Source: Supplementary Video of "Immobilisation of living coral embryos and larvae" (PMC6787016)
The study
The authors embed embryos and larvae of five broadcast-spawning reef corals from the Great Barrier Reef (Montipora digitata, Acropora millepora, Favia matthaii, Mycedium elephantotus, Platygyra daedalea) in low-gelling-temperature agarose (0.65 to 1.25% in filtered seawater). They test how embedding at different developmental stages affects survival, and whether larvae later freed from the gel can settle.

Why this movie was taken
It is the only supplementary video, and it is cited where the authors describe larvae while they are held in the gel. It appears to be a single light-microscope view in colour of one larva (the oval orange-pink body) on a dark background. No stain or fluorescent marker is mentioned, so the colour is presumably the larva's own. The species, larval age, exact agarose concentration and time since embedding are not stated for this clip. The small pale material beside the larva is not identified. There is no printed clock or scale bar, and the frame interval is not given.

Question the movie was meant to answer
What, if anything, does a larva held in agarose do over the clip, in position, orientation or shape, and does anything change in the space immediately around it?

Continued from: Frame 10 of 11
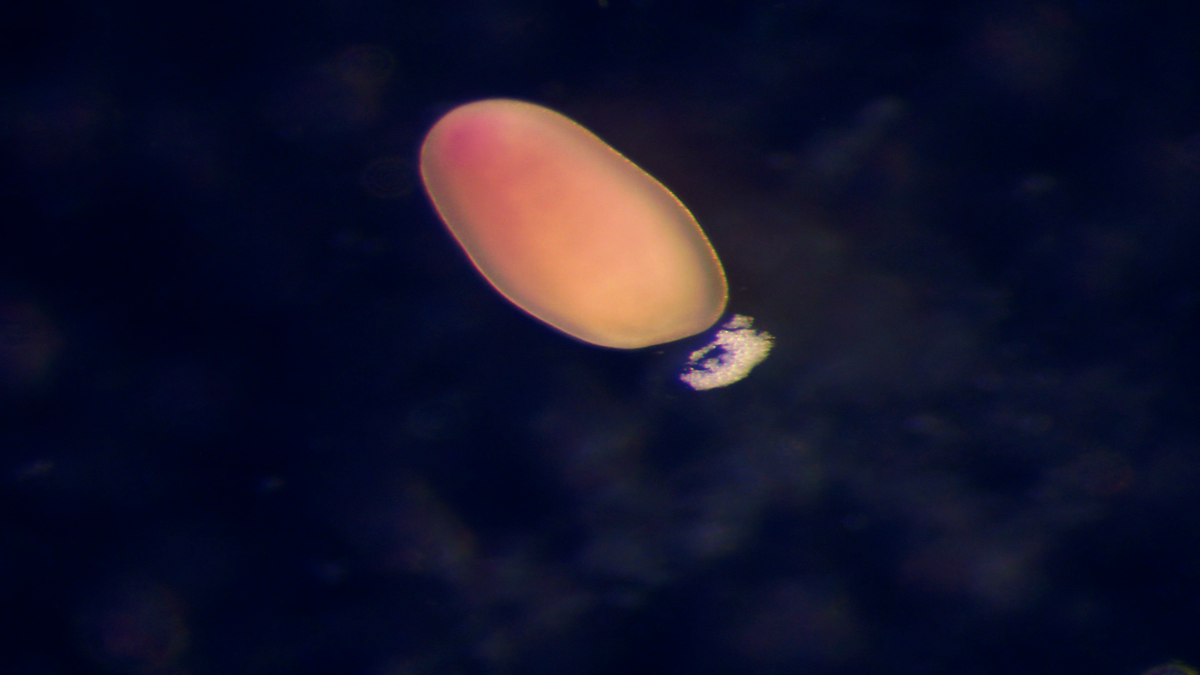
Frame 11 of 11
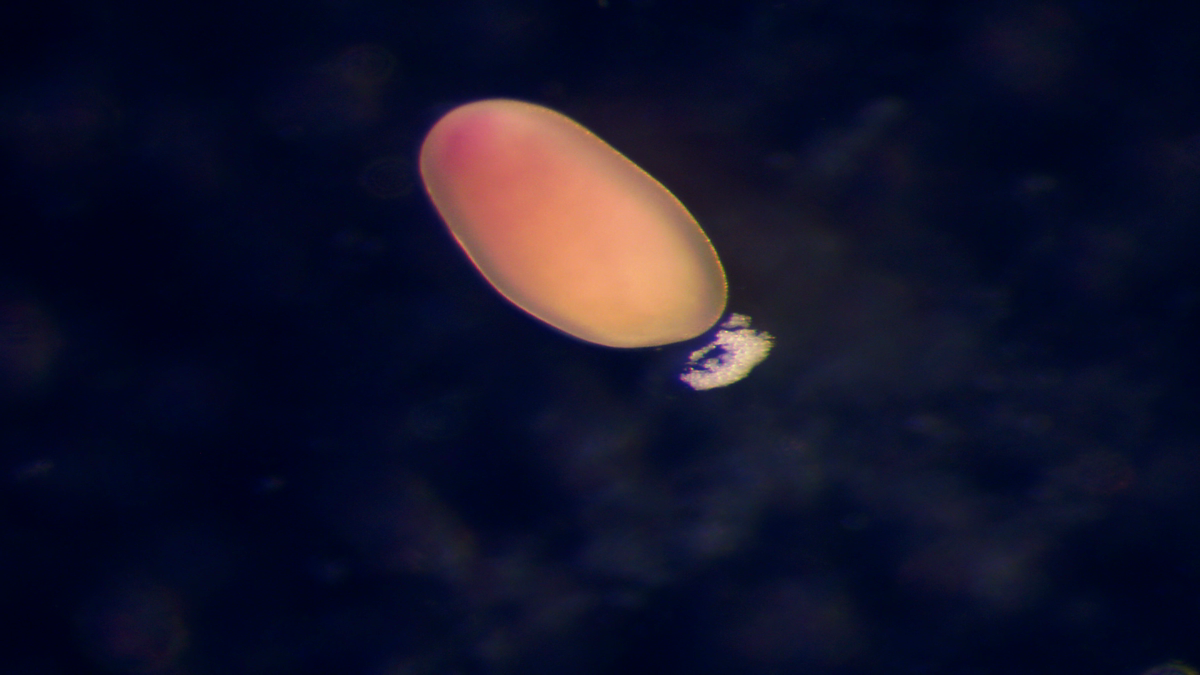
The larva is probably still rolling slowly, while its clump-facing pole fills out. The pigment patch edges a little farther from the tag-side flank, and the pattern inside the core keeps changing while the body stays in place. The middle of the polar wall has moved outward and is rounder, but the shoulder farther from the tag remains drawn in. The body is again as long as at the start, having been about 1% shorter midway. Contractile epithelial cells there may be easing, though a fuller side rolling into profile could look similar.

The speck off the polar face now lies slightly nearer the ectoderm, and the small fragment has crept toward the larva, opening its gap from the clump. Weak ciliary flow, displaced pocket fluid or recoil of the mucus or gel that the wall had pushed could do this.

Across the clip, then, the agarose prevents travel but allows reversible flattening of one pole and probably a slow partial roll of a few tens of degrees. That activity suggests a living larva, although the cilia were never resolved and survival after release is not tested here.

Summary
A coral planula typically swims and rotates with ectodermal cilia, and changes shape with contractile cells acting on a soft, lipid-rich interior. Here agarose stops its travel, but the body stays active. Times are frame numbers because the interval is unknown. From the first interval the core's mottling slides slowly away from the tag-side flank, and it moves faster from frame 4, so the larva is probably rolling throughout. The pigment patch joins this shift visibly from frame 6. Meanwhile the less pigmented pole flattens (frames 1–4), becomes concave (frames 5–6) and straightens by frame 8 as the wall near the tag pushes out and the opposite shoulder draws in. By frame 11 the pole is rounder again, though not back to its starting outline. Body length falls by about 1% to frame 6 and then recovers. The flanks and the pigmented end hardly change contour. The main clump stays still; only the tag and small nearby pieces move. Cilia are never resolved.

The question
The movie answers this partly. The larva does not travel, and its long axis turns by only about 2°, mostly through the change at one pole. Its shape does change: the pole is straight by frame 4, most concave at frame 5, straight again by frame 8 and rounder in frame 11. The sliding core pattern (clearest in frames 1–5) and the pigment patch (compare frames 5, 8 and 11) support a slow roll of a few tens of degrees, but do not fully exclude stirring inside. In the surrounding space, the small fragment moves toward the clump from frame 6 to 9 and back toward the larva by frame 11. A speck first seen in frame 7 slides along the polar face, while the main clump stays put. Missing scale, timing and a free-swimming control prevent measuring rates or the effect of the gel.

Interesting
First, pigment moves across the body while the flanks keep their contour to within about 1% of the body width. The gel pocket may hold the body's shape, or these regions may simply be round in section. I am confident of the steady contour and moderately sure of the roll, but unsure of the cause. Tracking surface beads alongside a labelled gel boundary would separate these.

Second, the polar dip travels away from the tag's corner, in the same direction as the core pattern, before it fades. An uneven pole rolling through profile could do this, as could a contraction passing between cells. In free Acropora millepora larvae, contraction also proceeds gradually in discrete events across muscle groups (PMC13245902). I am confident of the outline change, but not that contraction caused it or that this pole is oral. Oral markers, focal stacks and a reversible muscle relaxant would test it.

Third, small particles move beside a stationary clump, suggesting a thin fluid or mucus layer at the larval surface. The fragment advances as the wall bulges, which fits pushing; the speck runs along the surface in the direction of the roll, which fits drag or ciliary flow. My confidence is low. Fast imaging of cilia and tracer beads, with and without ciliary inhibition, would help.

